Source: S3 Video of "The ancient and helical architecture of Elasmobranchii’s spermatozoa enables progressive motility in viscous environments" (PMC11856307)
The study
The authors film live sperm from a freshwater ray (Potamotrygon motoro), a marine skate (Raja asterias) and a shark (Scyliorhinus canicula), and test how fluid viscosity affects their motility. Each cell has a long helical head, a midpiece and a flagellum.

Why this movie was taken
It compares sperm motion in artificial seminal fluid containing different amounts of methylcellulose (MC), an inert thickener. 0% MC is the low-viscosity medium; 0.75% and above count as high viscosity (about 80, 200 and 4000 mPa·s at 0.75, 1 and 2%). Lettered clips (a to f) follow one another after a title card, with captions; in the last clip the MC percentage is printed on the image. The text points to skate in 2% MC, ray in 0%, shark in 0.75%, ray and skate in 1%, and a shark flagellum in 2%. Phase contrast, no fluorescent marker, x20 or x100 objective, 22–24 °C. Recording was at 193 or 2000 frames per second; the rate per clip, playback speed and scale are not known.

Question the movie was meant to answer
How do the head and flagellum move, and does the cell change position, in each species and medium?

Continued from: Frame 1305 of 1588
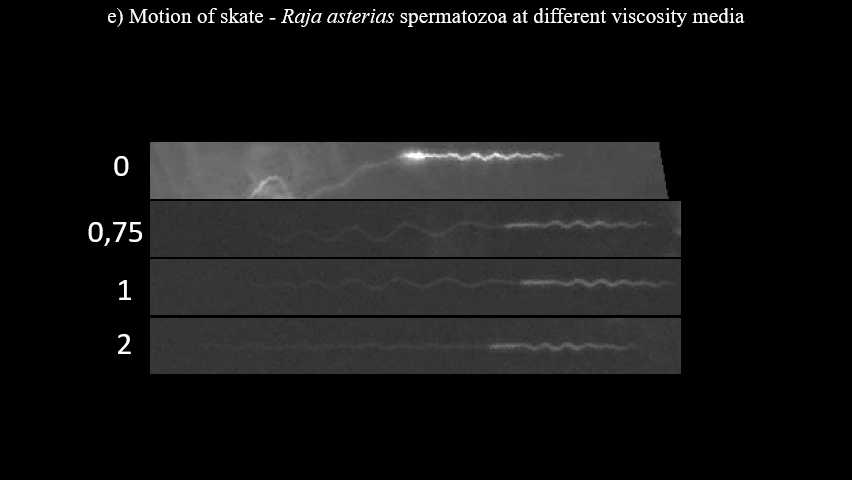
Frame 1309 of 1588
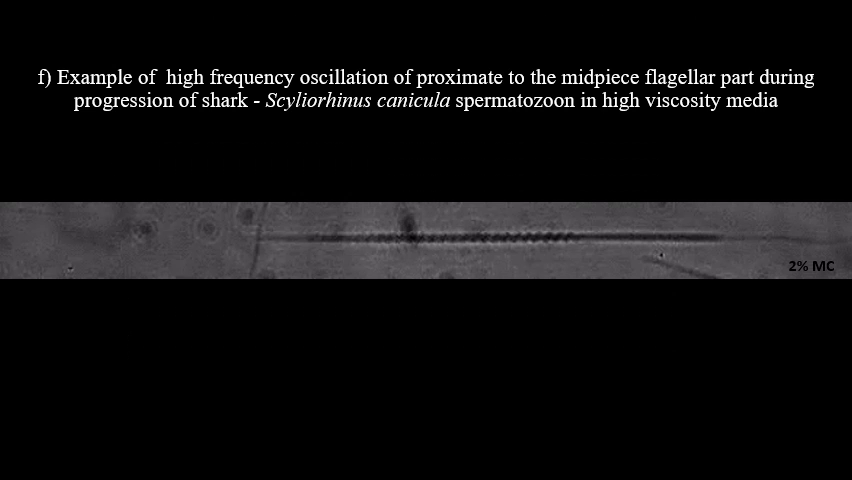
A single shark sperm in 2% MC replaces the skates, seen close enough to resolve how tightly its nucleus is wound. Its helical head carries many shallow, closely spaced turns, confirming the fine screw suspected in the shark comparison and unlike the open corkscrews of ray and skate. The turns fade into a thin tapered tip, probably the acrosome, which ends beside a crossing fibre. Behind the head, the smooth, thick midpiece runs straight, about half as long as the head, and narrows abruptly into the flagellum.

The flagellum leaves the midpiece almost in line with the head, so this moment shows very little bending. Drag at about 4000 mPa·s probably limits dynein-driven bends to small amplitudes. The "high frequency oscillation" is the authors' caption and could be planar vibration or a small rolling helical wave seen side-on. This first view shows neither oscillation nor progression; the fibre and the dark particle beside the head may serve as landmarks.

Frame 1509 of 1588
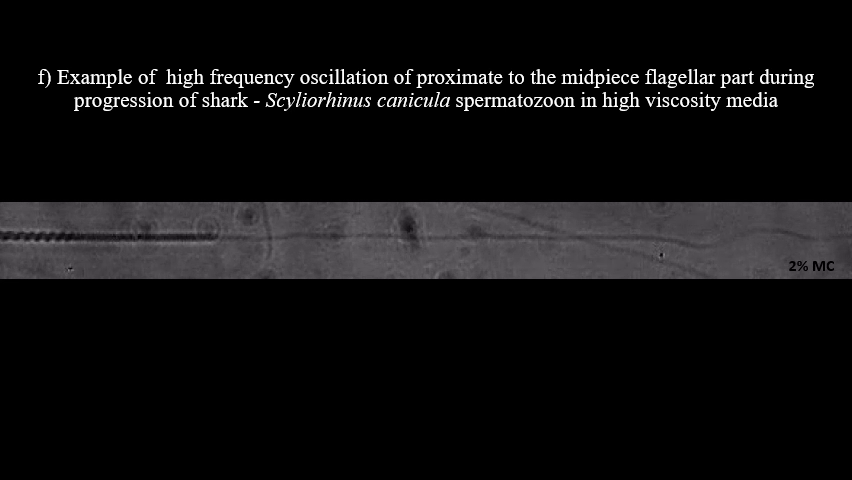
The shark sperm threads steadily through 2% MC, its head and midpiece advancing about 1.1 times their combined length along an almost straight line. It passes the crossing fibre and dark particle while the particle stays put, so this is swimming, not drift. The even pace fits propulsion balanced by drag throughout.

The head's fine turns shift steadily relative to the cell, so the nucleus is probably rolling rather than sliding straight. If the turns run tailward, as in the skate, they move back about a quarter faster than the cell advances, which would be a fairly well-gripped screw; the sampling could also hide a slow roll in the other sense.

The flagellum runs nearly straight for a long stretch behind the midpiece, and clear bends appear only farther back. Viscous load and a stiff proximal axoneme probably keep early bends small, while dynein sliding builds them toward the tail. The short fade just behind the midpiece could be blur from the captioned oscillation or weak focus; the sampling does not resolve that oscillation.

A second shark sperm crosses obliquely, showing its serrated head, then midpiece and flagellum, at a similar pace, and a third passes through the field's edge on a parallel course. The crossing cells do not visibly deflect, so they probably pass at different depths, and progression here is not unique to one cell.

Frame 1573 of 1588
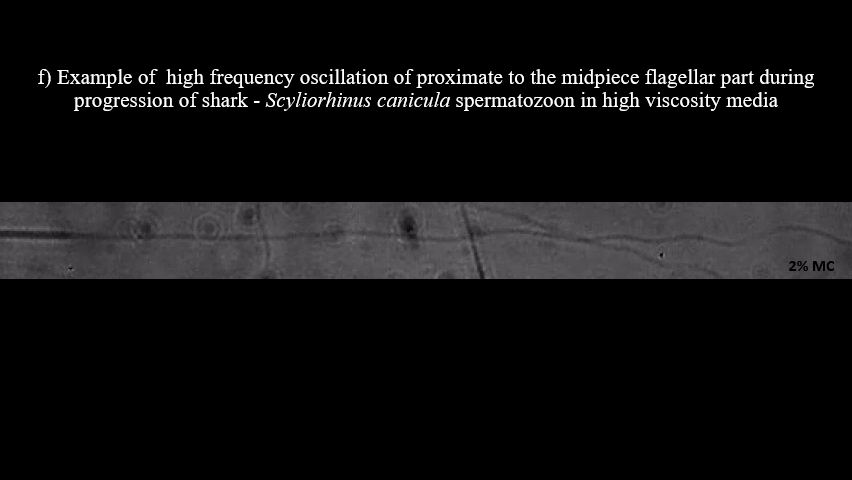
The shark sperm keeps an even pace through 2% MC, advancing about one midpiece length, or a third of the head-plus-midpiece length, as its head leaves view and particles stay fixed. Its midpiece remains straight and the flagellum follows it along the same track.

The flagellum's distal bends slip back only about a fifth of the distance the cell gains, while smaller bends appear farther forward. Provided no whole waves were missed, tailward waves travel slightly faster than the cell swims, extending the skate's low-slip grip to shark.

The blurred stretch behind the midpiece moves along with the cell, so it is not a local flaw in the field. It fits rapid small-amplitude bending driven by proximal dynein, but a tilt out of focus could also explain it and the sampling cannot count beats.

A dark, tapered rod, probably the leading tip and head of yet another sperm, cuts steeply across the flagellum, apparently faster than this cell. The flagellum does not buckle, so the two probably lie at different depths.

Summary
Elasmobranch sperm drive a helical head with dynein-powered flagellar bends, and the head rolls like a screw as it goes; the midpiece probably transmits thrust and torque to it. Without inertia, progress depends on how well bends and head grip the fluid. A skate sperm advanced through 2% MC with little slip of either (frames 233–313). A ray sperm also swam in 0% MC, but its tail hooked and slipped (329–513). In side-by-side clips, shark (529–761), ray (789–1021) and skate (1033–1305) sperm all advanced steadily in 0.75–2% MC. The 0% cells stayed active but gained little, with looping or lopsided flagella and head rocking or turning. Thickening flattened the skate wave, whereas ray sperm kept deep distal bends. Shark sperm, with a finer head helix, threaded through 2% MC past stationary particles, their distal bends slipping back only slightly (1309–1573). Thick fluid improves the head's grip and probably suppresses yaw, at the likely cost of slower beating.

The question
The movie answers most of this. Displacement is clear: heads of all three species advanced in every thickened medium, supported in most panels by fixed debris (313, 729, 989, 1233, 1509). In 0% MC, the single ray sperm advanced past fixed specks (513), but the compared cells mostly reshaped their flagella and turned or drifted (729, 989, 1233). Tailward flagellar waves are inferred in skate and shark (313, 1305, 1573). The head rolls in skate and ray in thickened media: its turns run tailward, the sense that drives fluid backward (313, 989, 1233). In skate, one rotation carried the cell about a third of a pitch at 0.75% MC, half at 1% and nine tenths at 2%. In shark the turns also shift, but the sense is not resolved (1509), nor is it in the ray in 0%. Handedness and the head's share of thrust remain open. One cell per condition and unknown playback rates prevent speed rankings; shark proximal oscillation is captioned but not resolved here.

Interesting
1. In 2% MC, skate and shark flagella nearly retrace their own path, and the skate head turns about once per pitch gained (313, 1233, 1573). The polymer may act as an elastic guide rather than merely thick fluid. I am fairly confident of low slip, less of its cause or whether the head's spin is driven. Track turns and beads at known frame rates, comparing MC with a viscosity-matched Newtonian fluid.

2. Under load, the skate flagellum flattens while the ray flagellum bends deeply toward its tail (789, 1233). Axonemal stiffness or dynein regulation may differ between species. Confidence is low to moderate, given single cells. Measure curvature along many flagella, with electron microscopy of the accessory columns.

3. In 0% MC, flagella hook or loop asymmetrically (529, 761, 789). Low load could permit over-curling, but calcium-driven asymmetry, damage or snagging could look similar. Confidence is moderate for the shape, low for the cause. Image calcium while moving the same cell between media, and test whether added viscosity straightens it.

4. Heads keep their corkscrew while swimming straight here, yet another film from this study shows them buckling in 1–2% MC. The nucleus may be stiff enough to screw but flexible enough to steer. Measure head bending against thrust in single cells.

